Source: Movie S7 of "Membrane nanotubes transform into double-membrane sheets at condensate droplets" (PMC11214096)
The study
The authors use a cell-free mimic, giant unilamellar lipid vesicles filled with a dextran/PEG polymer solution and held in a microfluidic device. Raising the outside osmolarity with sucrose draws water out, so the inside separates into PEG-rich and dextran-rich liquid phases. Excess membrane is stored as thin nanotubes that protrude into the vesicle and can adhere to the interface between the two liquids. The study asks what shapes this membrane takes there. No proteins or cells are present.

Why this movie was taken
It is an enlarged view of a vesicle in which nanotubes at the interface cross and entangle, an arrangement the authors call a nanotube knot. It is a single-panel STED (super-resolution) xy time series. The signal (black-red-yellow, brighter is stronger) is membrane dye, ATTO-647N-DOPE; the liquids are unlabelled. The usual lipid mix is DOPC:DPPC:cholesterol 64:15:21, but the mix and degree of deflation are not stated for this movie. 26 frames; playback is 5 fps and the real frame interval is not given. Scale bar 2 µm.

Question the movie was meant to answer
How do the nanotubes, and the place where they meet, move and change shape over time, if at all?

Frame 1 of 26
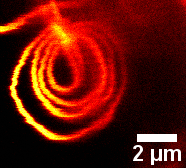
The system is a vesicle whose membrane has more area than its deflated volume needs, and the surplus is stored as nanotubes reaching into the interior. In similar vesicles, PEG binding to one leaflet is thought to give the bilayer the spontaneous curvature that stabilises such tubes. At the PEG/dextran interface a tube can adhere by covering part of that costly liquid-liquid contact, so it is confined almost to a surface but can still bend and slide, because the bilayer is fluid.

Here the membrane dye shows about four nested loops, the outermost nearly 6 µm across, converging on a bright streak roughly 1 µm long. That streak is probably the knot, where several tubes overlap and add their dye, although a single image cannot separate entanglement from fusion or a small membrane fold. Further membrane strands leave this region, one ending in a bright segment away from the loops. The loops are crisp on one flank and blur on the other, most likely because the interface tilts out of the focal plane, so tube paths there cannot be traced. The smooth curves suggest gently bent tubes. The movie now tests whether the loops slide and fluctuate, and whether the junction moves, tightens or loosens.

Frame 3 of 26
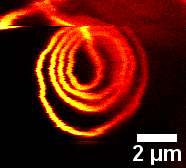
The nanotube assembly moves as one unit while its tubes keep flexing. The loops and the bright junction shift together by about 1 µm, almost all of it in the last step, yet the nested order of about four loops and their convergence survive. This suggests a linked network carried by the interface, or drift of the whole vesicle, rather than tubes sliding independently. The sharp horizontal break through the top of the knot means the sample or scan jumped mid-frame, so the junction's shorter look and its altered links to the outer strands are not evidence of tightening.

Local shape does change within the lower, intact part: the outermost tube closes from about 1 µm to 0.6 µm from its neighbour on the crisp flank and gains a shallow inward bend, as expected for a soft, fluid tube free to bend along the interface. The innermost loop's far arm is now sharp up to the junction, probably because the interface tilt or focus changed; this supports a tube entering the knot but does not separate crossing from fusion.

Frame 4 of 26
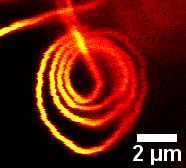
The knot keeps its connections while the whole nanotube assembly shifts again. All four loops move 0.6 to 0.9 µm in unchanged order. The outer strand is carried too: measured against the last unbroken frame, its crossing and the loops have each moved about 1 µm in roughly the same direction, because the upper part of frame 3 was recorded before the jump. The distance from knot to crossing grows only slightly, from about 0.9 to 1.1 µm. Such a shared step fits carriage by the interface or vesicle drift better than independent sliding, though loop spacing also changes by 0.1 to 0.25 µm.

With no scan break in this frame, the bright junction is again about 1.1 µm long, confirming that its shorter look was an artefact rather than tightening. The innermost tube runs straight into it, making a teardrop loop. Beyond the junction, a broad strand leads outward and crosses a long strand in an X, so the bright segment that seemed to end earlier probably belongs to a continuous strand. Overlap or a true membrane connection would look alike here.

The outermost tube has lost its inward bend and is smoothly convex, so that bend was a transient fluctuation, or partly motion during the scan, rather than a pinned kink.

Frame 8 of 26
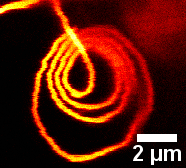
The knot holds while its loops change size relative to one another: the outermost tube bulges outward by roughly 10%, while the teardrop shrinks, its perimeter falling from about 6.2 to 5.4 µm. The middle loops keep nearly the same reach. All four keep their order and still converge on a bright junction of nearly constant length that moves only 0.2 to 0.3 µm. The gap between the outer pair, on the side facing away from the knot, widens from about 1.5 to 1.9 µm, mostly by frame 6. This qualifies the earlier picture of a unit carried along. Tube length may be slipping through the junction, which would favour entanglement over a fully fused junction, but a changing interface tilt could also alter the projected sizes.

The strand leaving the knot lengthens from about 1 µm to at least 1.6 µm as its crossing with the outer strand retreats and leaves view, so its end can no longer be located. It now looks like one sharp line, probably because it came into focus. The outermost tube's bends differ from frame to frame, as expected for thermal or flow-driven flexing; its new corner is too recent to call a lasting kink.

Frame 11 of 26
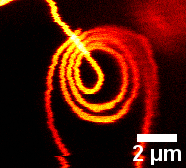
The coil redistributes length while its knot comes into focus enough to show how it is built. The strand runs straight through the bright junction and continues as the teardrop's far arm. Four tube arms meet it about 0.3 µm apart on one side, and each lines up with a partner on the other: the teardrop's near arm with the second loop's far arm, and so on outward. The outermost near arm lines up with a short spur, clear from frame 10. This looks like one tube wound around its own lead, with the spur perhaps its tip. It would let tube slide and strengthens the entanglement reading, although a single plane cannot exclude fusion at the crossings.

The turns do not change together. The teardrop shortens by 10 to 15%, mostly in the first step, just as the second loop reaches about 0.3 µm farther; the gap between them jumps from about 0.6 to 1.2 µm, then falls back to 0.8 µm. The middle loops narrow by about 10%. The outermost tube narrows too, and its gap from the third loop grows from 2.0 to beyond 2.4 µm as it leaves view, mostly in the last step. A scan jump cuts its lower end there, so the amount is uncertain. Its corner at frame 8 has relaxed. The junction keeps its length and moves 0.2 to 0.3 µm per step.

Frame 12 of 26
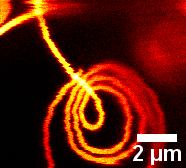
The nanotube assembly is carried together again, and length keeps shifting among its turns. The knot moves about 2 µm along with its loops, and the outer strand follows by roughly 1.4 µm, so most of this is probably interface or vesicle drift. The four crossings keep their order and spacing, so the junction stays about 1.1 µm long. The drift also brings a broad, evenly stained patch of membrane into view beside the outer strand; it could be a wide membrane sheet or the vesicle wall cut obliquely.

With drift set aside, the teardrop shrinks again, its perimeter falling from about 5.0 to 4.4 µm, while the next loop reaches about 0.25 µm farther from the knot, regaining its recent loss. The outermost tube widens by roughly 10%, so its earlier narrowing was reversible. Such unequal changes suit turns slipping past one another, although tilt could contribute.

The crossing with the outer strand is back in view, leaving about 3.6 µm of exposed strand. Only about 2 µm was visible one frame earlier, with the crossing then out of view, so the growth cannot be given exactly. Tube may be paying out of the knot, or the crossing may be sliding away. The spur persists in line with the outermost turn's near arm and stops abruptly after about 0.4 µm, which suits a tube tip better than a tube fading out of focus.

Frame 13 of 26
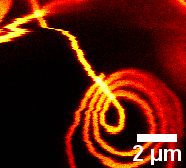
The whole nanotube assembly jumps sideways by about 1.1 µm, and the knot survives intact. The jump happened mainly during the scan: the outer strand and the strand leaving the knot break sideways at the same height, so the apparent thin neck there is motion, not a narrowing tube. A smaller step across all four loops at a shared height is probably motion too. Only the outermost tube shows an additional lower bend, which may be real flexing.

Within the knot, length redistribution pauses. The junction stays about 1.1 µm long and the teardrop keeps nearly its size, while the next loop draws back by about 0.15 µm, undoing some of its last extension. Corrected for the jump, the strand from knot to crossing is about 3.8 µm, so there is no clear further paying out. The spur travels with the junction, suggesting that it belongs to the knot. Such cohesion fits entanglement but would also fit a fused junction.

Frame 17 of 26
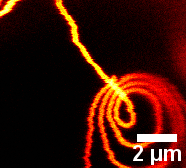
The knot is letting its inner turns draw in while the strand leading out of it lengthens, so redistribution has resumed after the pause. From the junction to the edge of view the strand already measures at least 4.9 µm, against about 3.8 µm to the crossing earlier. The knot and outer strand are moving apart rather than drifting together. Meanwhile the teardrop's perimeter falls from about 4.3 to 3.9 µm, and the second loop's reach from about 2.9 to 2.5 µm.

The third loop does not follow: its gap from the second, opposite the knot, widens from about 0.6 µm to 1.3 µm by frame 16 before leaving view. Some tube is probably slipping outward through the junction, perhaps pulled as the outer strand recedes. If the coil is one tube, the teardrop is the turn next to the strand and should tighten first, as it does. Yet its loss of about 0.4 µm is less than the strand's gain of at least 1.1 µm, so other turns must contribute or the crossing must slide. The blurring far arms suggest that tilt also alters projected sizes.

The four crossings stay evenly spaced with the spur beside them, so any sliding neither loosens nor visibly tightens the junction. The outermost tube's lower bend has straightened, so it was transient.

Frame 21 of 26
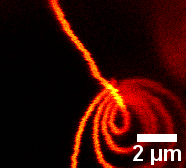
The knot stays intact, and sliding of tube through it slows or pauses. The teardrop's length varies by about 10% from frame to frame without a sustained trend, so the earlier shortening does not clearly continue. The second loop draws in from about 2.5 to 2.3 µm, mostly in the last frames, when the focus is also changing. The third loop holds its lead, about 1.3 µm beyond the second when its far side returns to view midway. The strand out of the knot now shows at least 5.2 µm, but this lower bound rises mainly because the knot, after wandering back toward the edge midway, ends slightly farther from it. The outer strand meanwhile leaves view the other way, so further paying out is possible but unproven.

The last frame probably records a tilt or focus change of the interface: the far arms blur together and the strand and inner loops dim by roughly a fifth, while the outermost tube's near arm brightens by about a quarter, which bleaching alone would not do. That arm's bends appear, shift and smooth out, so they are transient flexing. The junction's flattened look partway through coincided with a scan jump; it later regains its earlier length, with the spur still faintly attached.

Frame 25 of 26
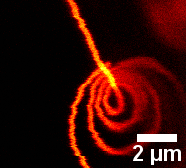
The knot survives another shared displacement, and its second loop draws in while the teardrop inside it hardly changes. That loop's reach from the junction falls by about 10%, closing its gap to the teardrop from roughly 0.9 to 0.7 µm, mostly across the scan jump. The third loop, back in view, still lies about 1.3 µm beyond the second, so the turns are not shrinking together. Some tube may have slipped through the junction, but tilt could also foreshorten the loop.

The knot first moves about 0.35 µm farther from the edge that cuts the strand, leaving at least 5.6 µm of strand exposed in frame 22, the longest yet. It then jumps back by well over 1 µm during a scan that sheared the loops. Out-of-focus membrane nearby shifts the same way in both steps, favouring vesicle drift. The visible strand shortens to about 3.6 µm because the knot nears the edge of view, not because tube is reeled in.

In the last step the outermost tube bows outward, widening its gap from the third by about 0.3 µm, probably by flexing. The strand and junction brightened again just after the earlier dimming, supporting a focus change.

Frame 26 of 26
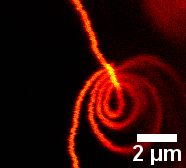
The knot lasts to the end of the movie, while the tubes around it keep flexing and the second loop draws in slightly more. That loop now lies about 0.5 µm beyond the teardrop, down from 0.7 µm. Since the teardrop also reaches slightly farther, this small step could be slippage, tilt or ordinary fluctuation.

The outermost tube's outward bow has moved about 1 µm along it, away from the knot. Its gap from the third loop narrows slightly near the knot but widens by about 0.4 µm farther out, so the tube is bending, not simply expanding. The junction shifts about 0.3 µm with the base of the strand, while the teardrop's lower end barely moves, a slight pivot that motion during the scan could also mimic.

Overall, the tubes drift together, bend reversibly and probably exchange length, yet the meeting place neither unravels nor collapses. A sliding entanglement remains the best reading, but these images cannot exclude local fusion.

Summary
Water loss leaves the vesicle with surplus membrane, stored as fluid nanotubes. Those at the PEG/dextran interface gain adhesion energy by covering liquid-liquid contact, yet they can still bend and slide. Here four loops converge on a bright junction roughly 1.1 µm long. From frames 10–11 it resolves into a straight strand met by four evenly spaced tube arms, about 0.3 µm apart. Each arm lines up with the next loop's far arm, and the outermost with a short spur. The coil is therefore probably one tube wound around its own lead.

The assembly shifts as one in several steps (frames 1–4, 11–13 and 21–25), probably through vesicle or interface drift. Its parts also change relative to one another. The outermost tube bulges by frame 8 and extends by frame 11. The teardrop's perimeter falls from about 6.2 µm (frame 4) to 5.4 (frame 8), 4.4 (frame 12) and 3.9 (frame 17), then stays near 3.6–4. The second loop's reach fluctuates between about 2.8 and 3.3 µm until frame 14, then draws in to about 1.9 µm. The third falls only from about 3.6 to 3.2 µm. The strand lengthens from about 1.1 µm to its crossing (frame 4) to 3.6 µm (frame 12), at least 4.9 µm (frame 17) and at least 5.6 µm (frame 22). Junction and loop order last to frame 26. Real time is unknown.

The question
The movie answers this partly. It shows clearly that the tubes move: they drift together, flex reversibly (the outermost tube in frames 3–4, 8–11 and 25–26) and change relative size (frames 8, 9, 12, 17 and 26). The meeting place moves by micrometres and pivots, but it neither unravels nor collapses, and its crossings keep their order and spacing. Its shorter or flattened looks in frames 3, 18 and 23 coincided with scan jumps. Aster-like and bundle-like knots in companion movies also hold together throughout, but show no such resolvable coil.

Shrinking inner loops alongside a lengthening strand suggest tube slipping through an entanglement. One tilting focal plane cannot prove this, exclude fusion or give rates.

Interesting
1. The teardrop, the turn that continues into the strand, shrinks first and the second loop later, while the strand lengthens. A receding outer strand may be pulling tube out of the coil. The teardrop loses only about 1.5 µm between frames 8 and 17, while the strand gains about 3 µm, so other turns must supply tube or the crossing must slide. I am moderately confident, because tilt could foreshorten loops. Fast 3D STED could test whether total tube length is conserved, and a photobleached mark might show sliding, if it can be followed before lipid diffusion erases it.

2. The junction keeps its length and even spacing of crossings despite these changes, with the spur beside it from frame 10. Friction or adhesion between tubes may hold the crossings, and the spur may be the coil's free tip. If so, pulling out enough tube should drag the tip through and undo the coil. Confidence is low to moderate. Pulling the strand with optical tweezers should slide or loosen an entanglement, whereas a fused junction would resist or remodel.

3. The outermost tube gains and loses bends while the teardrop stays smooth, even as it narrows to about 0.8 µm. Shorter, tighter turns may fluctuate less, or the outermost tube may be slacker or less firmly adhered. Confidence is low to moderate. Fluctuation spectra from drift-corrected 3D movies, at varied interfacial tension, would help separate these.

